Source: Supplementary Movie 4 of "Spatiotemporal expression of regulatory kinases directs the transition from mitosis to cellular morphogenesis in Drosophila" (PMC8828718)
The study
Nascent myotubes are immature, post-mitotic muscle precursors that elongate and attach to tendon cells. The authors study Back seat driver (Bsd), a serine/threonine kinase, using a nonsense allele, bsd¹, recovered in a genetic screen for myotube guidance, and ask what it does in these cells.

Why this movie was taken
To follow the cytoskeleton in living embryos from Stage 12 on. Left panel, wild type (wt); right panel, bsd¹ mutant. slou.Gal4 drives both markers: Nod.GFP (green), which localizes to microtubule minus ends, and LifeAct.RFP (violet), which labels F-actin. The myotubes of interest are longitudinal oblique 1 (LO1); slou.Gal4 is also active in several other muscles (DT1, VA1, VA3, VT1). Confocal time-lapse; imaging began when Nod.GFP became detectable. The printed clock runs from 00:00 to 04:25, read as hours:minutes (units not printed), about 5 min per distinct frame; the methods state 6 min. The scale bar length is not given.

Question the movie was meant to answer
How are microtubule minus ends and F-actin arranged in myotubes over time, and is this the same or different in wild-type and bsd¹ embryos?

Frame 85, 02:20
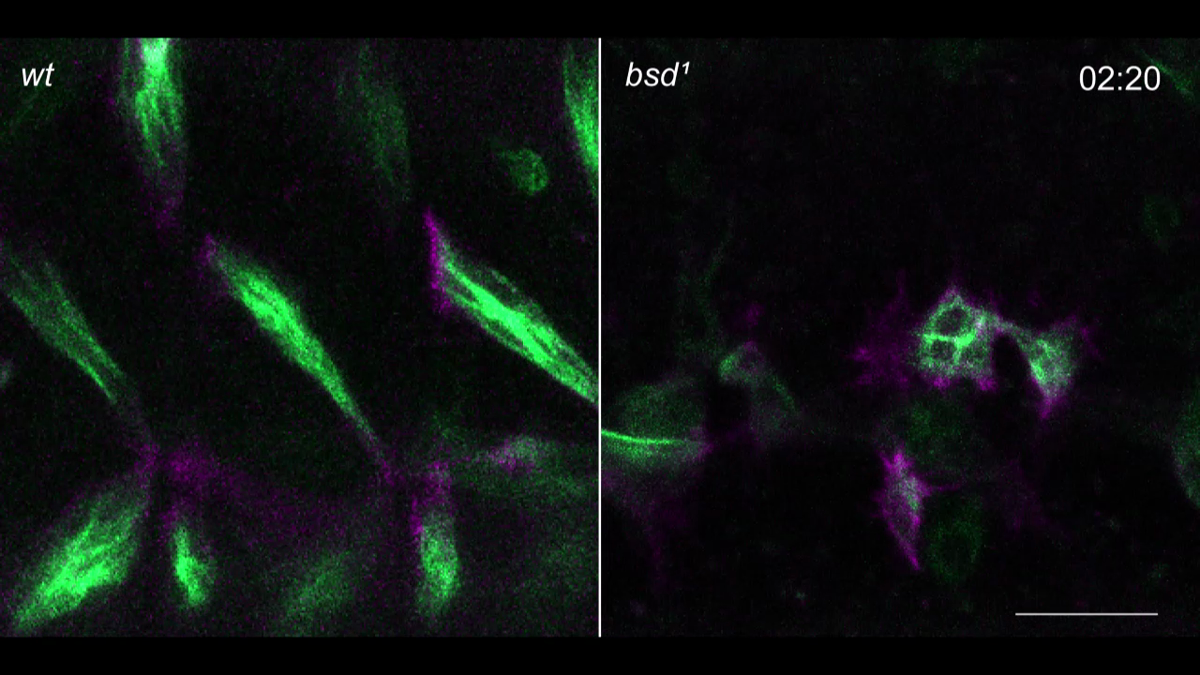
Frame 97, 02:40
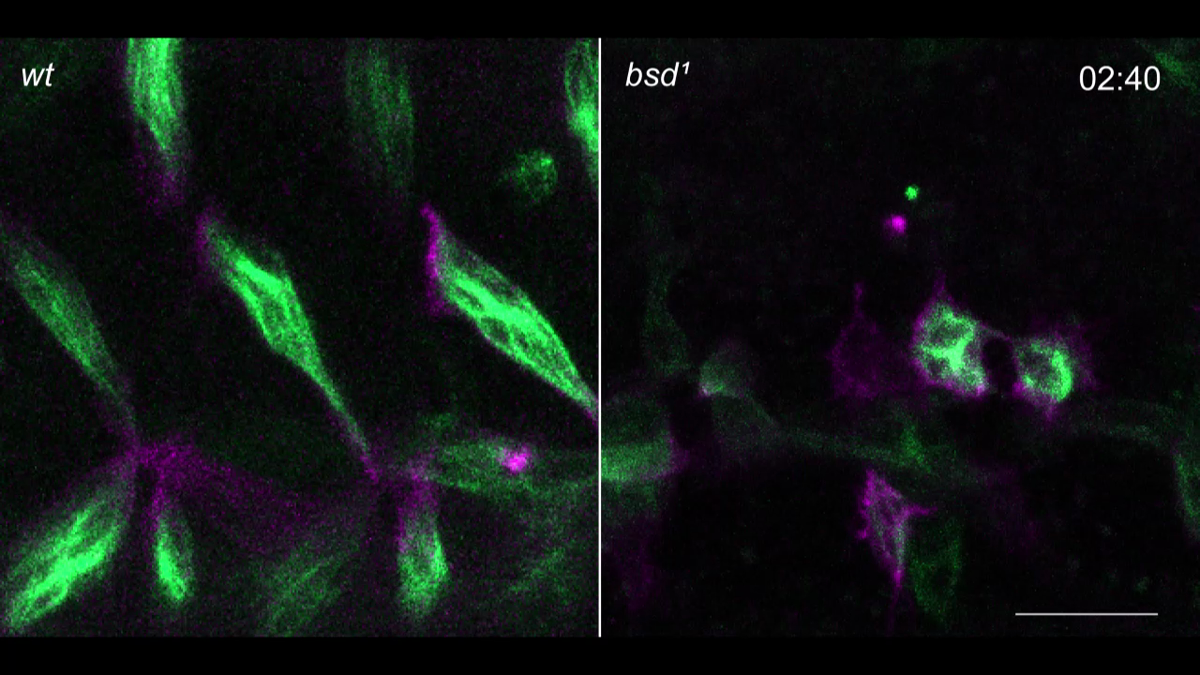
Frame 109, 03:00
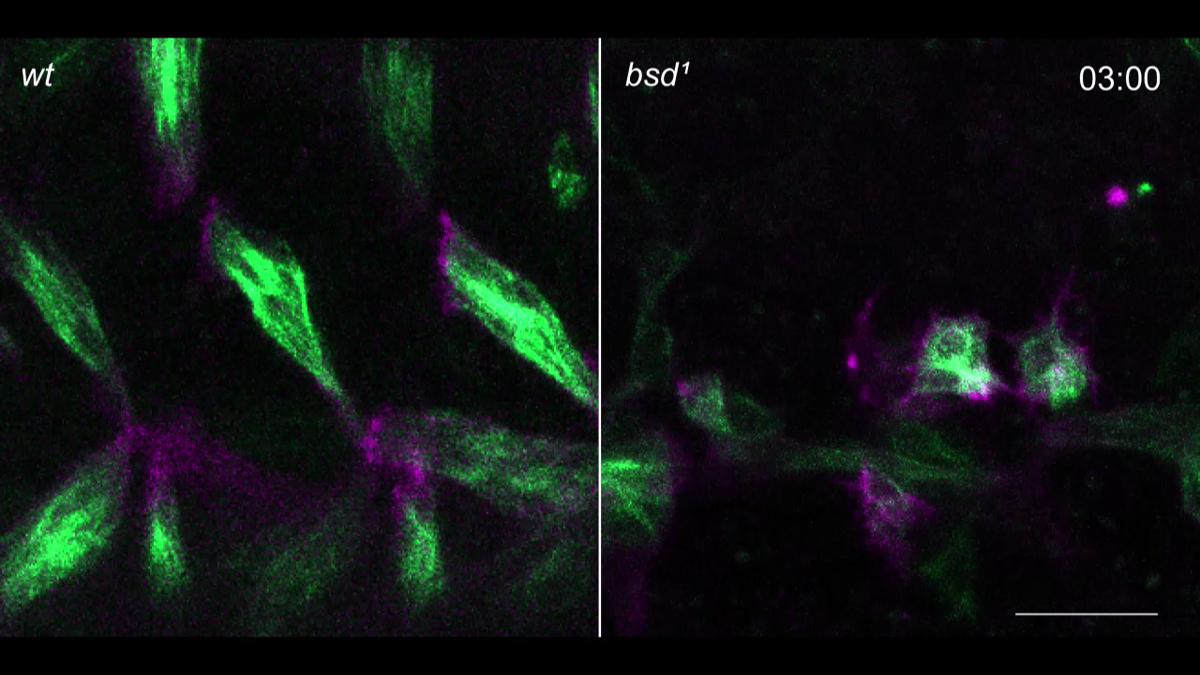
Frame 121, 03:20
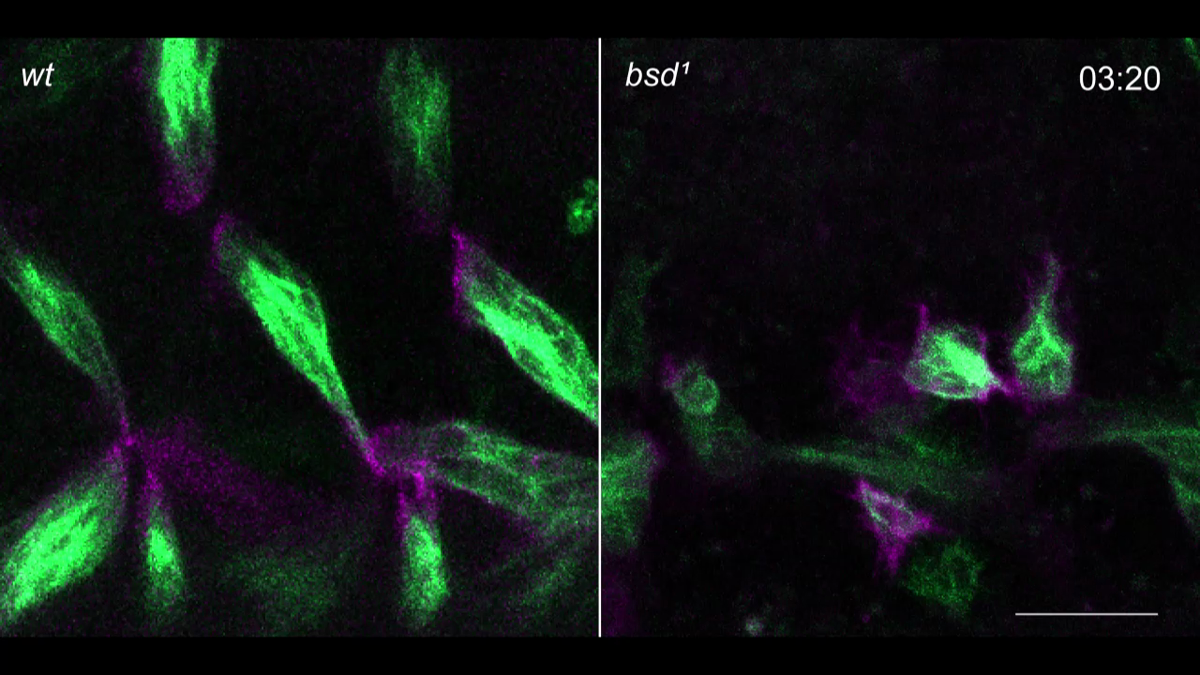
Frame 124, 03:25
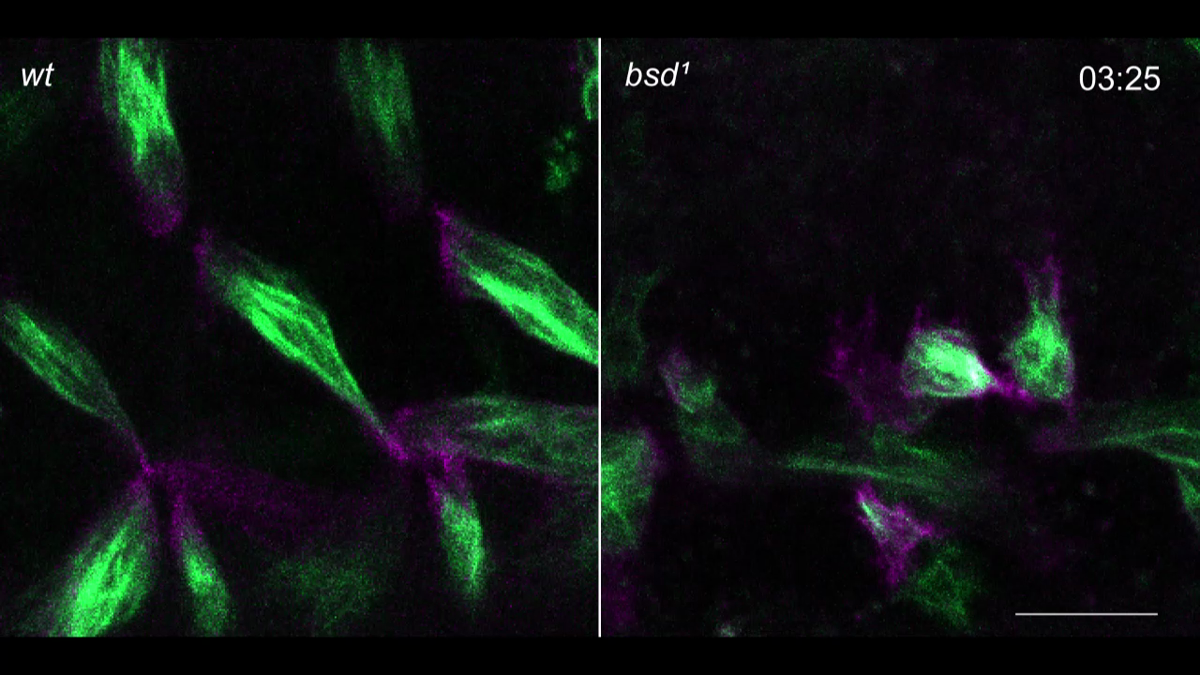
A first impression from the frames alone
Actin-only spiky zone precedes the side toward which the mutant lobe later elongates. Seen: LifeAct spikes with almost no Nod.GFP appear on this side from about 02:00-02:05 and persist, changing shape, past 03:45. From 03:45 to 04:00 the lobe lengthens toward the same place and the patch fades by about 04:15. Inference: if the patch belongs to the lobe, the cell had an actin front for over an hour without microtubules organizing behind it, so the missing step in bsd¹ would be coupling the array to the actin front rather than making the front. If it is a separate cell, the lobe may be contacting or fusing with it.

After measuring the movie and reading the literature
Actin fan precedes late elongation of one mutant cell
In one mutant fly muscle precursor, a spiky actin-rich patch without visible microtubule minus-end signal sat on one side for almost two hours before the cell body lengthened that way, but whether the patch belongs to that cell is unproven and actin-only zones also occur in normal muscles.

The decisive test cannot be run: no membrane marker or 3D data shows whether the patch belongs to the lobe. Two substitutes did not support it. Muscles that only touch pass the same LifeAct continuity test, and patch and lobe steps are no better correlated than patch and a separate cell.

What is seen, in 1 of 1 broad lobe of one bsd1 embryo, is real. A spiky LifeAct patch with Nod at background appears at 01:50-01:55, covers roughly 4300-6300 px from 02:20 to 03:50, and has mostly gone by 04:20. Between 03:40 and 03:55 the lobe's aspect ratio rises from 1.45 to 2.35, with 98% of the gained area on the patch side. The tip enters the lower corner of the patch; roughly half of its footprint is covered and the upper spikes stay outside. Because the other end of the lobe is joined to a second lobe, the direction is weak evidence.

The likeliest reading, at about even odds, is the lobe's own leading edge. Supporting it, the patch shows no lasting nucleus-shaped hole and shrinks as the lobe extends. Against it are the two tests above, its faint start beside the lobe, and its size: wild-type LO1 tip zones are about 800-1800 px, and the one larger wild-type zone has no identified owner. A separate founder cell in contact is the main rival; a later review by this group says founder myotubes can fuse without Bsd, but no fusion was seen here.

The proposed cause, lost coupling of microtubules to an actin front, is untested, and nothing here supports it. Nod-free LifeAct occurs at 2 of 2 wild-type LO1 anterior tips in view and in the paper's wild-type stills. On the second mutant lobe, in one clear event, Nod followed the actin front within about 10 minutes, though it then stayed behind in most frames. No wild-type delay could be measured.

The paper reports delayed minus-end reorganization with largely unaffected actin. Fig. 6c,d and Supplementary Fig. 6d show a different bsd1 cell, without an evident large separate fan, and do not relate actin side to later alignment. Movies 1 and 3 lack the marker pair. What remains new is one unreported, unreplicated instance of an actin patch on the later growth side.

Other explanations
1. Separate slou-positive cell with weak Nod.GFP, touching or fusing with the lobe: about 30%. For: independent motion; polygonal outline with its own rim at 02:35-03:00, narrow neck at 02:30, upper spikes never absorbed; a neighbouring triangular cell is LifeAct-strong and Nod-weak; a review from the same group says founder myotubes can fuse with each other without Bsd. Against: no persistent nuclear hole and no Nod in about 2 h. No fusion event was seen.

2. Actin-rich edge of another muscle overlapping at a different depth: about 15%. For: the wt panel has a broad Nod-free LifeAct sheet, a dim Nod-labelled muscle lies under the lobe, and the patch starts faint as if entering focus. Against: the lower muscle shows no matching elongation toward the patch. Untested without depth data.

3. Artefact (noise, repeated frames, colour bleed, LifeAct.RFP seen before Nod.GFP): about 5%. The patch spans about 29 distinct images; RFP appearing first is possible only if it is a separate cell. Nod below background is a display effect. A LifeAct ring about 36 px wide in one image (02:30) is unexplained.

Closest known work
Nearest: PMC8828718 (source, opened), same movie: delayed arrays with largely normal actin, and minus ends away from F-actin in controls. Left as new: only that in 1 bsd1 lobe a Nod-free actin patch occupied the later growth side for almost two hours.

PMC11417883 (same group's review, passages opened): actin accumulates at the myotube leading edge, unlike discrete fusion foci; Bsd directs microtubules; founder myotubes fuse without Bsd (citing Yang and Johnson 2023, not found in the searches and not opened). Same: actin front as normal, and the fusion rival. Differs: no Nod-free front preceding elongation in bsd1.

PMC6127725 (passages opened): LT myotube tips form filopodia before attachment; lamellipodia-like protrusions in Git/Pak mutants. Same: spiky, broad actin ends. Differs: genes, muscle, no minus-end marker.

PMC4256407 (passages opened): actin filopodia of fusion-competent myoblasts during fusion; bears on the fusion rival only.

PMC7862658 (abstract only): myotubes moving by filopodia without lamellipodia.

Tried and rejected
Continuity as proof of one cell: rejected after the touching-muscle control, which joined at 29-33; the separate-cell control had worked only until 03:30, rising to 16-17 later. Shared motion: no support. Low Nod as active exclusion: rejected, wt magenta areas also go below background. Sector analysis as proof of prediction: rejected, the other end is joined to the second lobe. Scripts superseded: threshold from patch core (jumpy), line profile (crashed), right-lobe extent (noisy; redone). Movies 1 and 3 cannot show actin against minus ends.

